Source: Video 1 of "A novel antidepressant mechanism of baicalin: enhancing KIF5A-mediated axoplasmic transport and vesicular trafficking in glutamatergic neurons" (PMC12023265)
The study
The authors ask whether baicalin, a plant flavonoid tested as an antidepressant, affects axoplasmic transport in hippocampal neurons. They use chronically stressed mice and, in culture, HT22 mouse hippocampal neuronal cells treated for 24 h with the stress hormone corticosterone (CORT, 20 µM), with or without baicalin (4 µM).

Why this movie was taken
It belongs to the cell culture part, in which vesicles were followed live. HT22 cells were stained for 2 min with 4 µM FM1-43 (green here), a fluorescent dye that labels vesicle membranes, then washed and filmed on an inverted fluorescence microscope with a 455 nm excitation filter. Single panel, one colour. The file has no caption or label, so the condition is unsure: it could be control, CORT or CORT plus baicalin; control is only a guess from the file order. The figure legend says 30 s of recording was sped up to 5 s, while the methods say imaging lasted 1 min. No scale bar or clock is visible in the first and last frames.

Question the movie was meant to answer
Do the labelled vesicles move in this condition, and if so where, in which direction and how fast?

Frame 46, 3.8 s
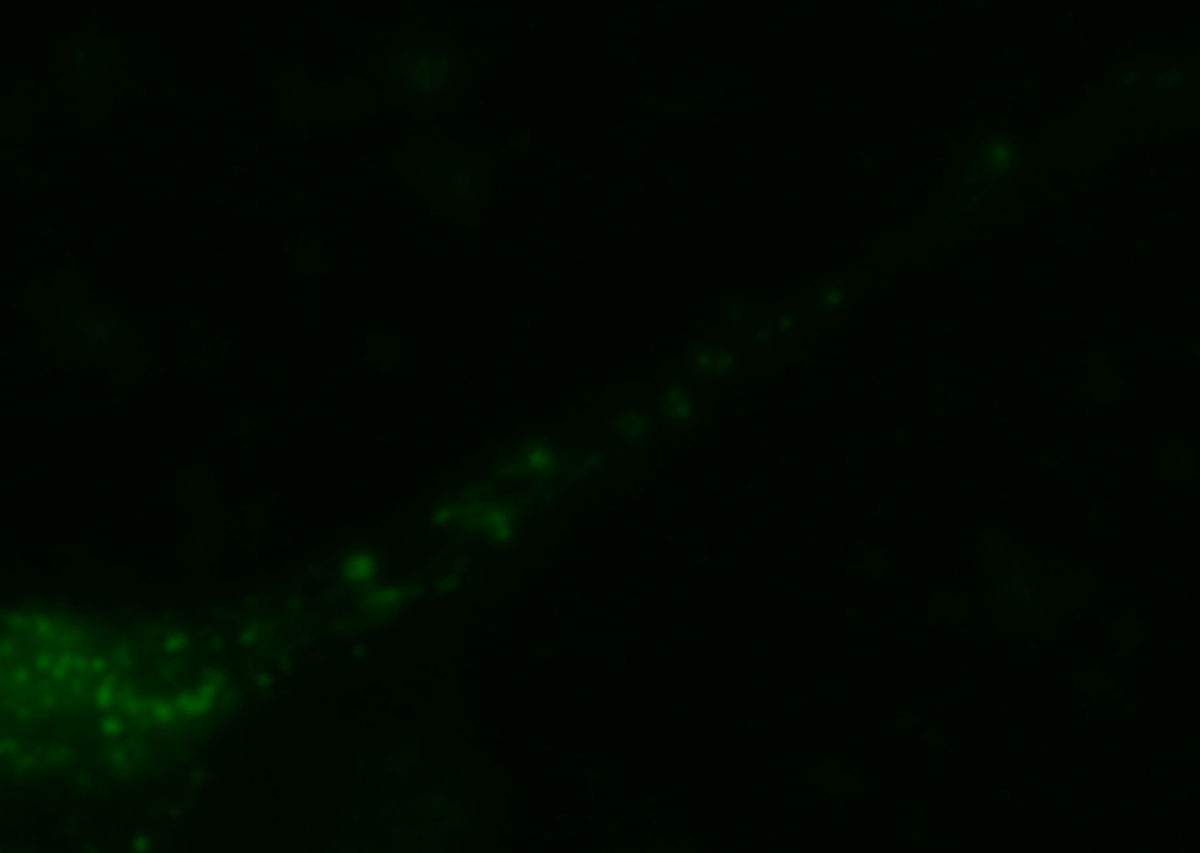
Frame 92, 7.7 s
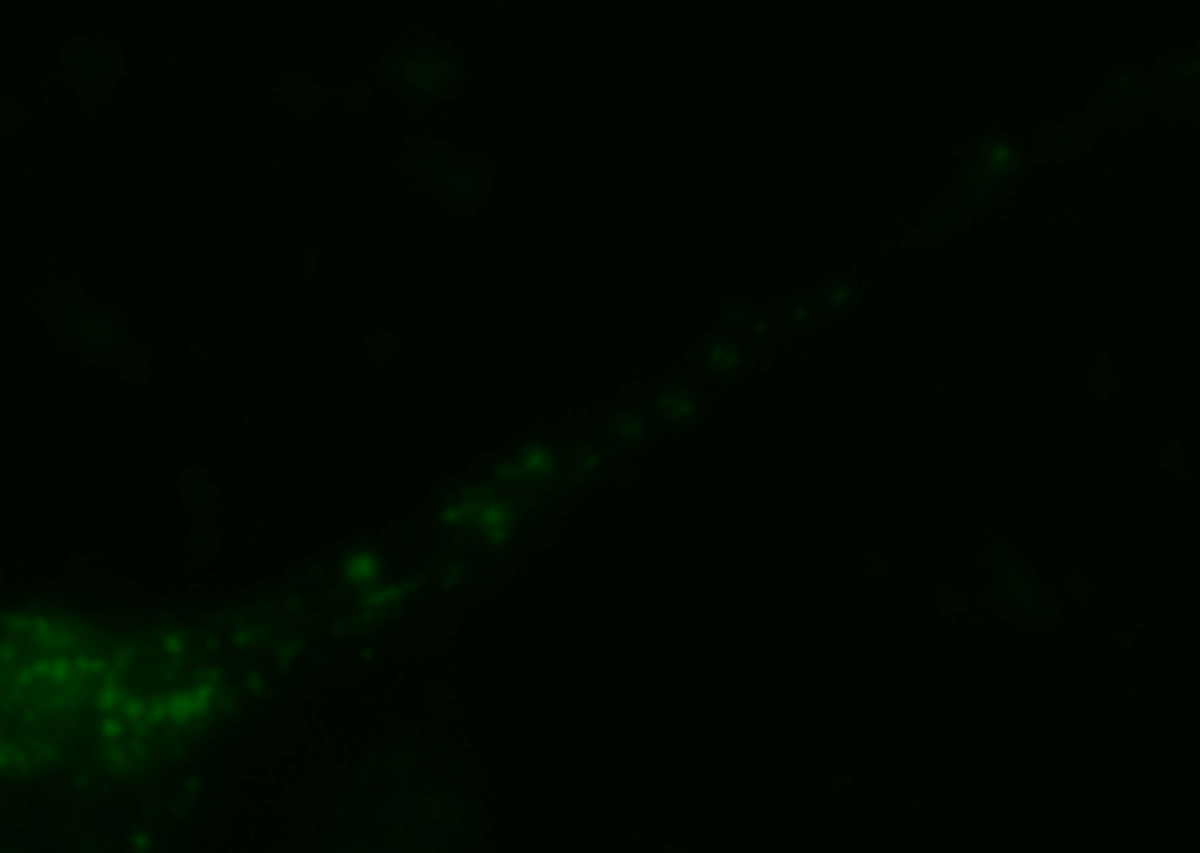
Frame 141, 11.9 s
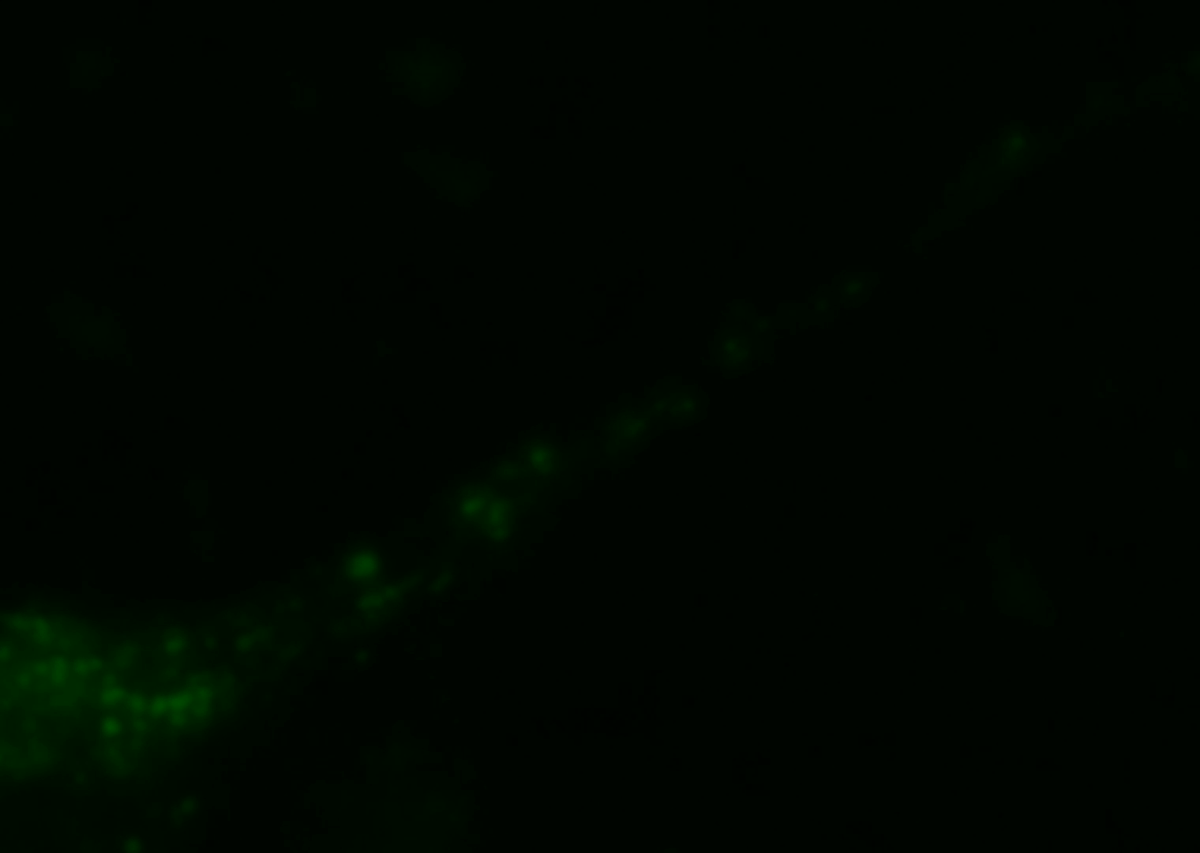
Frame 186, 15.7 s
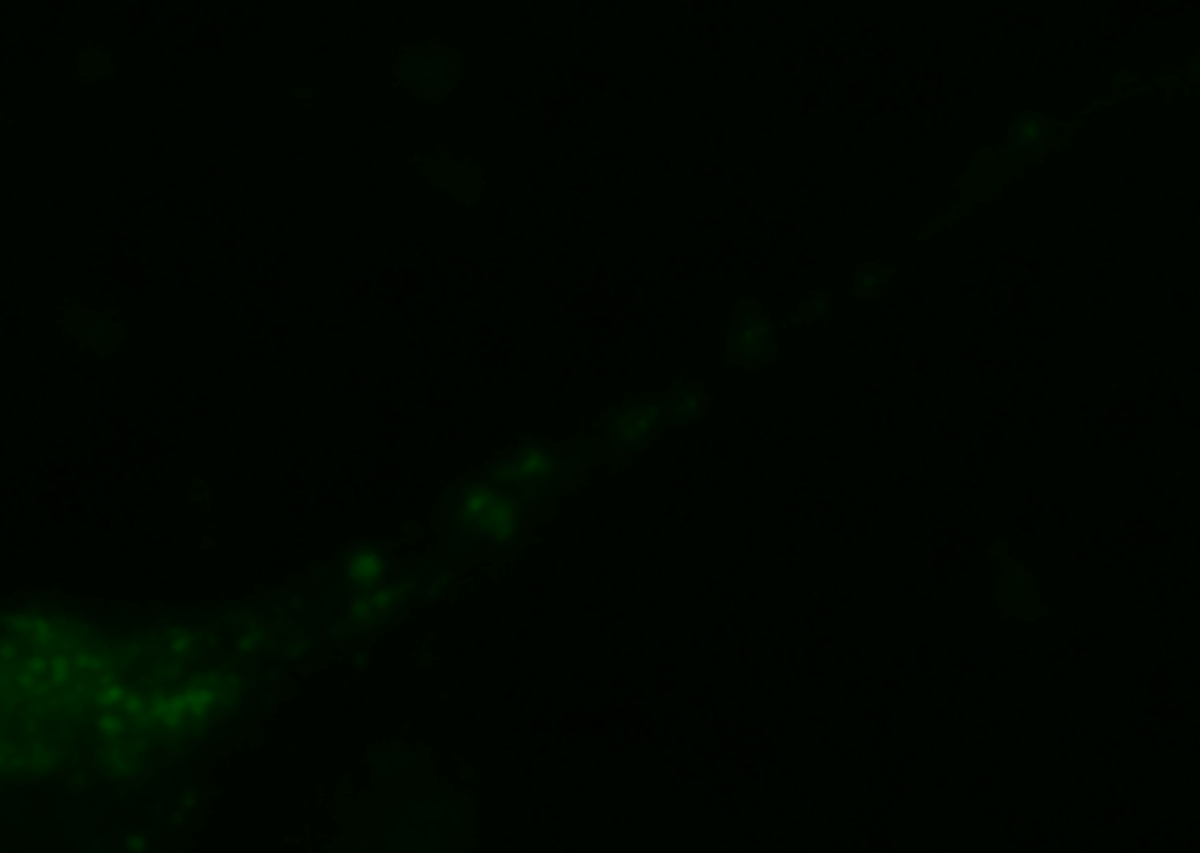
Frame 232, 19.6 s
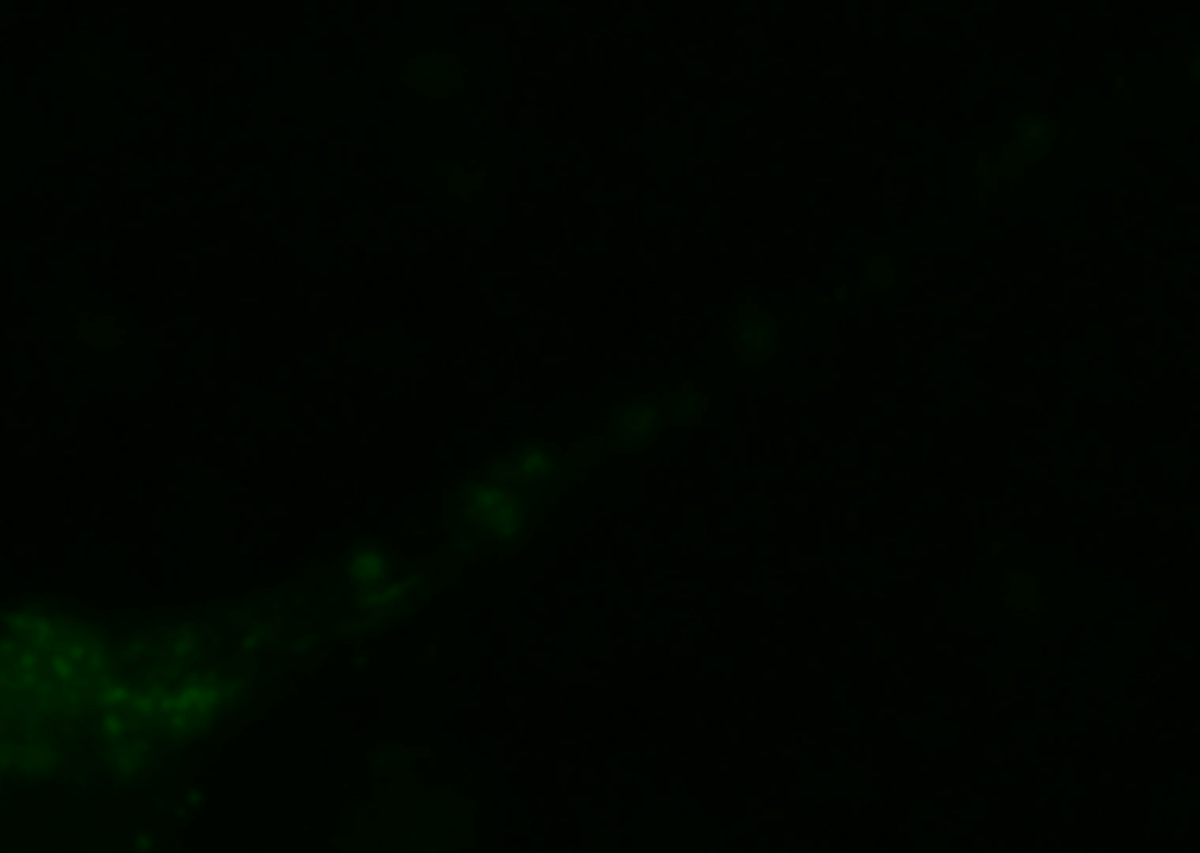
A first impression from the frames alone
Three well-spaced carriers creep outward at similar pace over similar distance, then nearly stop together. Seen: from about 7 to 16 s these three spots shift outward by similar amounts, so their spacing barely changes, and all slow at about 16 s. The first doublet in the middle stretch moves much less, and dish debris does not shift comparably over this period. Known: vesicles driven by their own motors usually start, stop and run at different speeds. Inference: matched slow creep could mean the carriers ride a shared moving support, such as a sliding microtubule bundle or a locally moving stretch of axoplasm, rather than walking separately. My notes favoured independent motors because faint vesicles between them stayed parked. Those faint spots could instead sit on the plasma membrane or glass. Onsets are not perfectly matched: the middle carrier starts earlier and the distal one mostly later.

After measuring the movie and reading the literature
Three vesicle spots drift outward out of step
In one cell, three glowing vesicle spots in a nerve-like process end up moving about the same distance, but they start and speed up at different times and a spot between two of them stays parked, so one moving support carrying all three is unlikely; what does drive them was not tested.

What cannot be tested comes first: whether a support moves beneath the vesicles needs labelled microtubules or mitochondria, and no movie has them. Everything below concerns timing in one cell.

In a thin process of this control cell, three vesicle spots creep outward. The first reader noticed that they shift by similar amounts between about 7 and 16 s. That is right: after drift correction they gain 35, 32.5 and 33.5 px in frames 80-195, while the first doublet gains 1.4 px.

The timing does not match. In frames 80-120 the distal carrier stands still (-1.3 px) while the next gains 13.2 and the middle 7.0; in 120-150 the distal gains 19.7 and the next 5.5; in 180-220 the next adds 12.1 and the others almost nothing. The pace is similar in one of four intervals. The distal start and stop are firm in 8 of 8 tracker settings; the middle stop is not, since the settings disagree.

The neighbours agree with separate movement. A spot between the middle and next carriers shifts only 3 px in frames 75-165. A faint spot bursts forward and then rests while its neighbours advance. Near the tip one spot leaves outward by 63 px while the one beside it stays. A spot nearer the soma gains 29 px with other timing.

Several results go against a simple independent picture. Two of 15 pairs correlate at p 0.05 or less: middle-distal and faint-next. The middle-distal value falls to 0.24-0.30 in 8 of 8 other settings. Two of the three spacings vary no more than those of a parked pair, and the positive control weakens when noise is doubled. So a single support for all three is unlikely (about 5%), but coupling of some pairs is not excluded (about 10%).

Neither of two other movies shows a comparable outward group: 0 of 28 spots move far in the CORT cell, and in the CORT+baicalin cell 2 of 41 mover pairs correlate, as chance would give.

The paper identifies this cell as its control, marks moving vesicles and plots speed, with no synchrony analysis in what I read. Known bulk movement of the neurite cytoskeleton is far slower than the paper's roughly 0.08 um/s, but without a scale bar or sure playback speed that comparison is indirect. Ordinary pausing vesicle transport, as described elsewhere, is the simplest account; that each spot has its own motors is inference.

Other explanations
1. One shared moving support for all three (as proposed), about 5%. FOR: equal net shift, similar pace at frames 150-180. AGAINST: distal still for frames 80-120 while next gains 13 px; parked spot between. Published bulk movement is 13-18 um/h or about 0.1 um/min, against the paper's control mean of about 0.08 um/s; this movie has no scale bar. A parked spot stuck to membrane or glass would not count against it; not testable.

2. Partial coupling: only middle and distal, or only faint spot and next, share a support, about 10%. FOR: r 0.55 (p 0.05) and 0.43 (p 0.02). AGAINST: 2 of 15 pairs without correction; middle-distal not significant in 8 of 8 other settings; the faint spot rests in frames 120-180 while next gains about 17 px.

3. Process stretching or swelling change, about 3%. AGAINST: s311 gains 29 px while s430 and the first doublet, farther out, do not; one tip spot stays. The outline itself was not measured.

4. Stage drift or whole-process shift, about 1%. AGAINST: debris and soma move a few pixels.

5. Compression or bleaching, about 1%. The video refreshes strongly every 6 frames and mean signal falls from 8.7 to 3.9. This blurs timing by about 0.5 s of playback but cannot make 35 px shifts.

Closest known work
Nearest opened: PMC4039462 (passages read): single vesicles in Drosophila neurites with segmental velocities, pauses and reversals, as seen here; other cargo and species. Left as new: nothing established; only the untested partial coupling.
- PMC5544698 (passages read): docked mitochondria and microtubules advance in bulk in chick sensory and Aplysia neurons, 13-18 um/h in chick, with microtubules labelled. Same idea as the first reader's; much slower.
- PMC9635826 (passages read): collective microtubule-network movement in hippocampal neurites, about 0.1 um/min, support imaged.
- PMC13015778 (passages read): essay proposing cargo co-migration with moving microtubules, example nuclear migration; no test on small vesicles in the passages I read.
- PMC5132087 (passages read): independently moving cargo classes in SCG axons; not synchrony within a class.
- PMC3823856 (abstract opening only): forward movement of the cytoskeletal meshwork in Drosophila.
- PMC6823667 (abstract opening only): crowding impedes axonal cargo.

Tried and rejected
- First traced path was about 20 px off centre; replaced. One drift script failed and was rewritten.
- Middle-distal r 0.56 looked significant in the first shift test; with all shifts counted p is 0.05, and 8 of 8 other settings give p 0.12-0.19. Not accepted as synchrony, not excluded.
- My earlier statement that the middle carrier stops at frame 186 is narrowed: it holds for the centroid tracker, not clearly for the others.
- Displacement match depends on the window: 32% of 115-frame and 14% of 60-frame windows agree within 15%.
- Tracks after merges (s363 after about frame 170, faint712 after about 270, middle after about 280) jump between spots and were not used.
- Missing-frame splice near frame 110: middle and distal do not jump there.
- The eight-setting tracks in a check carry no drift correction.

